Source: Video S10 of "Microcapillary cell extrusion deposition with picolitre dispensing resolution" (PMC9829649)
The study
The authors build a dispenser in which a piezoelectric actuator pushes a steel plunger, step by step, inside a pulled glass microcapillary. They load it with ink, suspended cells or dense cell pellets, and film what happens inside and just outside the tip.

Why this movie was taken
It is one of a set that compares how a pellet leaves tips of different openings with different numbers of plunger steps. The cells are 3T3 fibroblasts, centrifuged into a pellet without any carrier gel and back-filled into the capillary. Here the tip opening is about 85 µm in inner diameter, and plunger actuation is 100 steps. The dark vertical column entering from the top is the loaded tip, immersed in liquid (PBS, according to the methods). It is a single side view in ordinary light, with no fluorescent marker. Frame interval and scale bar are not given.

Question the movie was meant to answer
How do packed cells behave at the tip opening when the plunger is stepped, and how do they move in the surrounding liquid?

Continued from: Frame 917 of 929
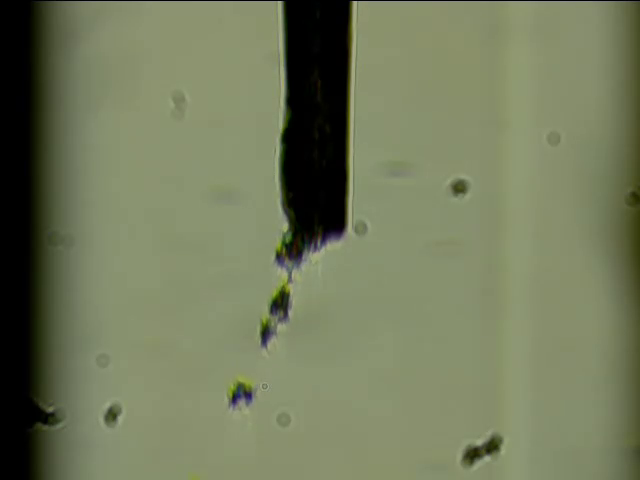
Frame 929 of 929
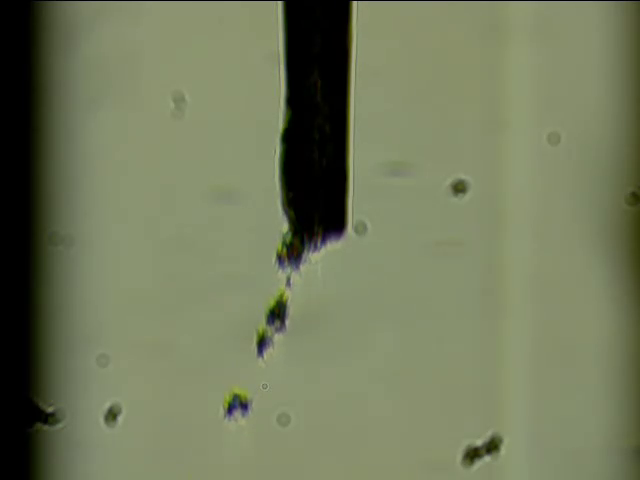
The pellet has now lost its last dark connection to the third packet, through failure at the upper end of the link. Pale liquid opens between the link and the funnel, which splits back into two blunt points. The link moves down behind the packet at a somewhat slower pace, so my suggestion that it might stay with the pellet was wrong. It is about one cell long but narrow, so it is probably a single stretched cell or a cell-strand remnant. Faint pale traces at its ends could still be tethers.

The packet shows no jump on release and covers nearly the same distance as the second packet, so the link was hardly restraining it. Both its files and the second packet's arch persist. The release comes about 95 frames after the last full push, while the lumen contents are still, so the final break is passive.

The two points left behind creep out slowly without recoil, and the far rim stays fixed. In this movie, the gel-free pellet therefore advances in discrete pushes and leaves mainly as cohesive packets, with some single cells, through slow necking on one side between and after those pushes.

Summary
Rounded 3T3 fibroblasts, packed without gel, behave as a soft, crowded material that is pushed in bursts and yields slowly. Seven times, at about frames 48, 173, 311, 433, 551, 695 and 828, the lumen contents jolt and the front advances; each motion dies away over tens of frames. These are probably plunger actuations, although the plunger is out of view. The first two pushes draw out narrow projections, and by about frame 349 single cells or tiny groups have left, forming a file of four. The third and fourth drive a larger cohesive mass out on one side. After the fifth, the mass necks and releases a clump of several cells (frames 597–610). The stump does not recoil. After the sixth it is fed from behind and necks again, so a second packet parts around frames 787–805. After the seventh a third necks, and its last dark link fails by frame 929. Released packets largely keep their shape, so their internal contacts outlast those at the waist. The far side of the pellet hardly advances after shedding its early cells. Friction, cadherins, matrix or DNA could supply the cohesion, but none is identified here.

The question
At this opening the pellet leaves first as a few single cells or tiny groups, then mainly as cohesive packets through slow, one-sided necking, not as a full-width plug. Early in the movie almost nothing emerges between pushes; what is already outside sags, stretches and breaks, so extrusion and detachment are separate processes. In the liquid, freed cells speed up about threefold with distance from the tip, and all single cells follow the same relation. A spreading jet would slow, and pushes do not speed freed cells up; the third briefly holds them back. Packets are roughly 1.3 to 1.4 times faster downward than single cells at equal distance, yet away from the tip they drift sideways equally fast. A shared bath current plus some sinking fits best. The stationary bodies are fixed to the chamber and report no flow. Without frame interval or scale, speeds remain relative.

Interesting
1. The last three full pushes are each followed by one packet, about 45 to 95 frames later. The pellet may therefore be portioned by actuation, rather than by an intrinsic breaking length. Three packets are few, and smaller surges occur in between. Varying the interval between actuations, and rotating the tip to test the one-sidedness, would decide.

2. Links stretch and fail without visible recoil, while the lumen contents are nearly still, and one leaves behind the third packet (frame 929). This suggests viscous slipping, with stretched cells or DNA and matrix strands as last tethers. I am fairly sure about the lack of recoil, but unsure of the link's identity, since refraction creates similar traces. Trypsin/EDTA lowers N-cadherin in other fibroblasts [PMC7787963], so cadherins may matter little if the cells were freshly lifted that way. DNA and membrane dyes, DNase treatment and chelating calcium would help.

3. Packets show about five times a single cell's image area but sink only modestly faster, less than a compact clump should if sinking alone moved it. Much of the descent may be current, or the packets may be loose; refraction also distorts image area. Why everything is slower near the tip is unknown; drag near the glass or a weaker current there are candidates. Tracer beads in the bath and sinking tests with the plunger stopped could separate these.

